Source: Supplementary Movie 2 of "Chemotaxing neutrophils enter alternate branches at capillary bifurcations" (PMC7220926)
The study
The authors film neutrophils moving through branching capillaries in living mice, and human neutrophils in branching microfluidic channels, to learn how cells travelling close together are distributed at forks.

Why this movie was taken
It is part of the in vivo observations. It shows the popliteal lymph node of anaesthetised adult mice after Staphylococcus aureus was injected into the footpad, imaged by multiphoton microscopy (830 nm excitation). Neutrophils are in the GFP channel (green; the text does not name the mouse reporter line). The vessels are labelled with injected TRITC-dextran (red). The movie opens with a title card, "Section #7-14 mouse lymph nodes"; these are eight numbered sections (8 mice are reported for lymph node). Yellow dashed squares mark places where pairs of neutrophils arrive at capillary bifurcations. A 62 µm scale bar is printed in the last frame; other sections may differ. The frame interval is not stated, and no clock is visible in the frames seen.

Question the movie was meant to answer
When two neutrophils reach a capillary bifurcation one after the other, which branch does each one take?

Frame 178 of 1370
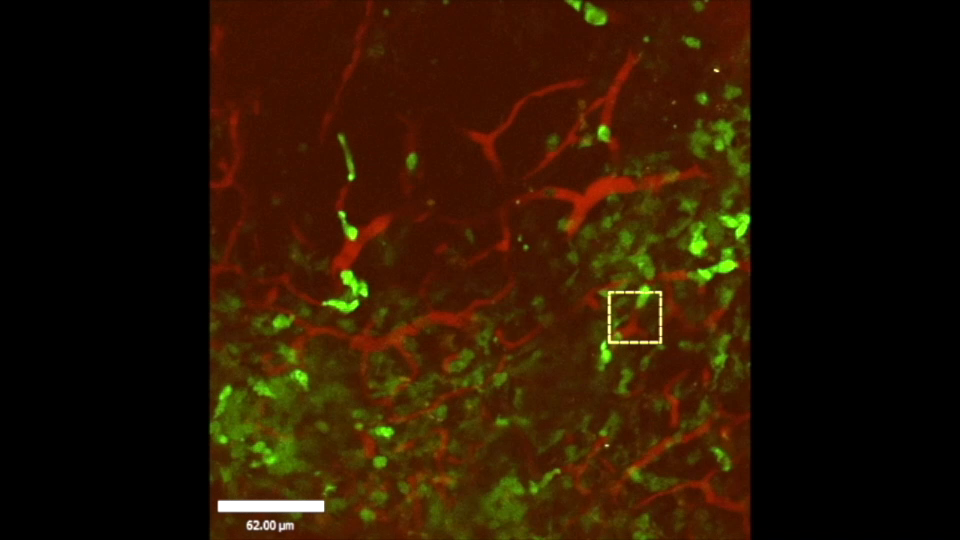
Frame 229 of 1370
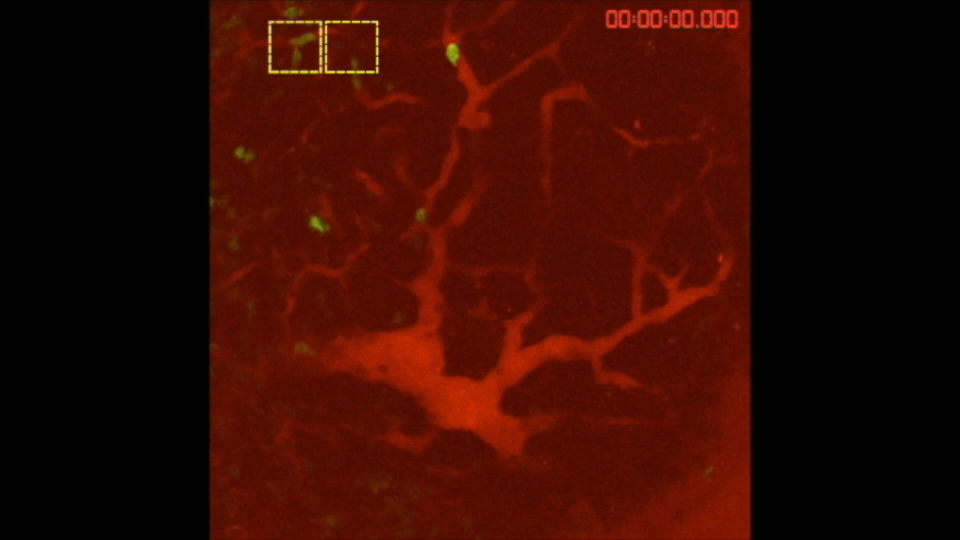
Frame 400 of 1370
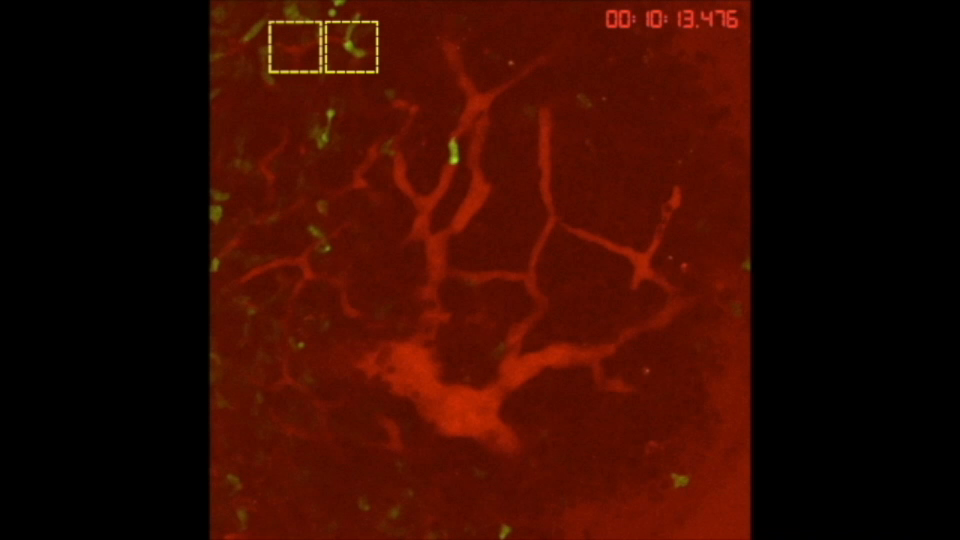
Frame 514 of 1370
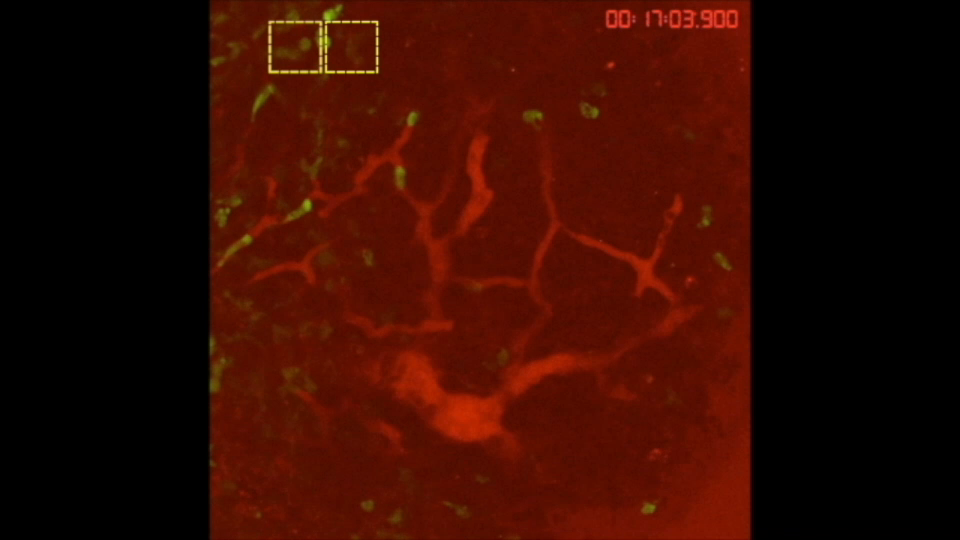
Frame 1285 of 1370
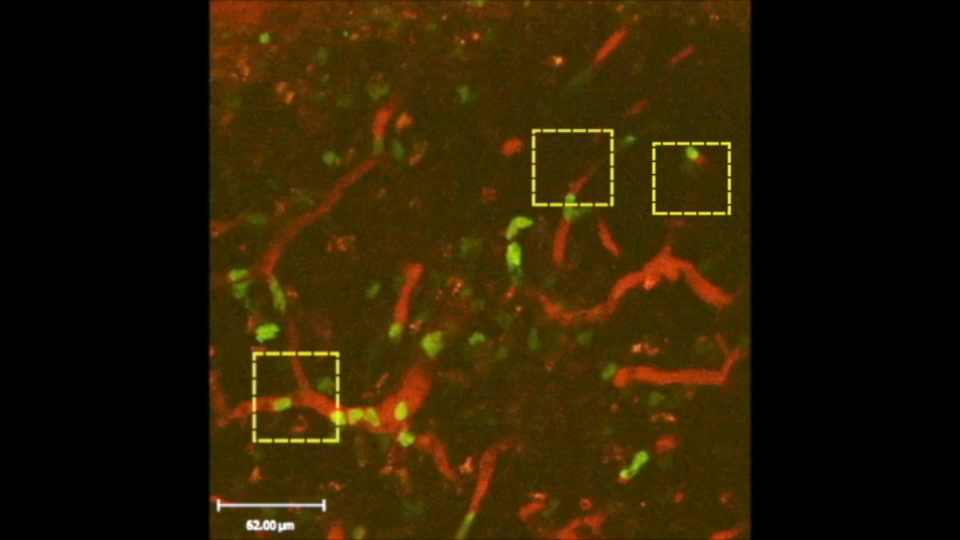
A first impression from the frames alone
The leader's influence on its follower may last only while the leader is still near the fork. In the frames, close pairs split while the leader is still in or beside its limb (first fork of section 8, frames 229-325; section 11, frames 901-928; queue's fork, frames 1300-1330). In section 7 (frames 151-178) the follower takes the same limb after the leader has cleared the junction. Inference: a fork may keep a brief memory of the last cell that decays as that cell moves away. Restored hydraulic resistance and refilled attractant should decay with different time courses. The pairs are few, and the three-cell train in section 13 repeats its limb, so either the memory has exceptions or the match is chance.

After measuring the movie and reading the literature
A leader's effect at forks fades within minutes
The mouse clips do not show that near leaders make followers split while distant ones do not, but in one microchannel movie of the same paper 42 of 47 followers arriving within two minutes took the other branch, against 69 of 161 arriving after four minutes.

The first reader proposed that a leading neutrophil sways its follower only while still near the fork, because close pairs split in sections 8, 11 and 10/14 while the section 7 follower repeated its leader's limb. Testing this needs leader spacing and delay for many pairs. The mouse movie cannot supply them: only section 8 has a clock and I could judge seven choices.

Those seven go against the contrast. All leaders were within about 22 pixels of the fork; four followers split and three repeated. In section 7, the supposed cleared case, the leader's rear was about 10 um past the fork. In section 8, a split, it was as far in pixels and had turned about two minutes earlier. In section 12 a follower probed both limbs, then took its near leader's. At the queue's fork one cell followed another at once, then the next split. Sections 10 and 14 are one recording, though the paper's table lists both.

The paper's channel-network movie allows the test. Among 247 tracked pairs at 63 forks, followers within two minutes alternated 42 times in 47, those after four minutes 69 in 161, with the same direction in all six rows. The fall survives removal of pairs with a possible unseen cell between them; shuffling sides within forks does not produce the early excess. The fitted time constant is 2.9 minutes, 2.0-4.1.

Delay, not distance, carried the effect when both were entered (p = 0.0024 against 0.67), though they are correlated at 0.85. So a fading influence is supported here, but not the title's emphasis on nearness. With the leader at least 34 um away, 10 of 13 quick followers still alternated against 53 of 114 slower ones, p = 0.044: a weak hint of memory. Occupancy remains a serious rival, and the limb-empty counts cannot settle it. My overall alternation, 55%, is below the 0.60 or more shown for all plotted forks in Fig. 8c; choice of pairs may explain this, unproven.

The paper already reports strong bias for contact and distant pairs and none for lone cells, and contact against distant was not significant. It explains the bias by blocked attractant and resistance; I tested neither. The nearest other opened paper measures interaction range by position in the train in other cell types. What is left as new is a time course from one field of one movie. Varying delay with the limb empty would decide.

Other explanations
1. Mouse contrast is chance or limb preference. For: 7 judged choices, near leaders both ways. Against: nothing in these clips. About 85%.
2. Pure occupancy in the network: bias only while the leader is in the limb. For: alternation reaches about half beyond 34 um; with leader's limb alone occupied 75% of 32 alternate, with both limbs empty 51% of 187. Against: distance adds nothing once delay is included; leader at 34 um or more but delay up to 3 min 10/13 alternate, 3-5 min 30/50, later 23/64; up to 3 min against longer p = 0.044. About 50%. The 'limb empty' short-delay counts (21/22) cannot decide, because a leader still at the junction scores as empty.
3. Missed cells create false repeats at long delay. For: tracking was incomplete. Against: strict filter leaves the curve almost unchanged. About 10%.
4. Fixed side preference of single forks explains the late level. For: late alternation 69/161, p = 0.08 against one half. Against: within-fork shuffling cannot give the short-delay excess. Likely contributes only late.
5. Limb width in the mouse. Against: repeats were scored in small limbs too (8.0/23.6, 8.5/16.6 um2). About 10%.

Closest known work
PMC7220926 (source, opened): same alternation, with three distance classes and bias lost in lone cells. Left as new: a time course, and delay predicting better than distance in its network movie.
PMC13117676 (passages opened): T-junction assay of leader-follower coupling in MDCK and MS-1 trains; range about one cell length by position in the train, no elapsed-time curve in the passages read; lists delayed responses and memory as possible extensions.
PMC4794234 (not opened, abstract opening only): self-generated gradients by attractant breakdown; no fork delays there.
PMC10187405 (not opened, abstract opening only): cancer cells at successive bifurcations in self-generated EGF gradients.

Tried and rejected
Automatic leader distances in the mouse clips: the first segmentation caught box edges and used misplaced forks; in a check the section 8 crop and marker were off and the dim section 7 leader was missed, so mouse spacings are by eye. Mouse delays cannot be pooled because only section 8 has a clock. The joint regression first failed and was rerun. The limb-empty test was run but does not isolate memory, since a leader at the junction counts as empty. Not run: scoring Movies 1 and 3; any test of attractant or resistance.

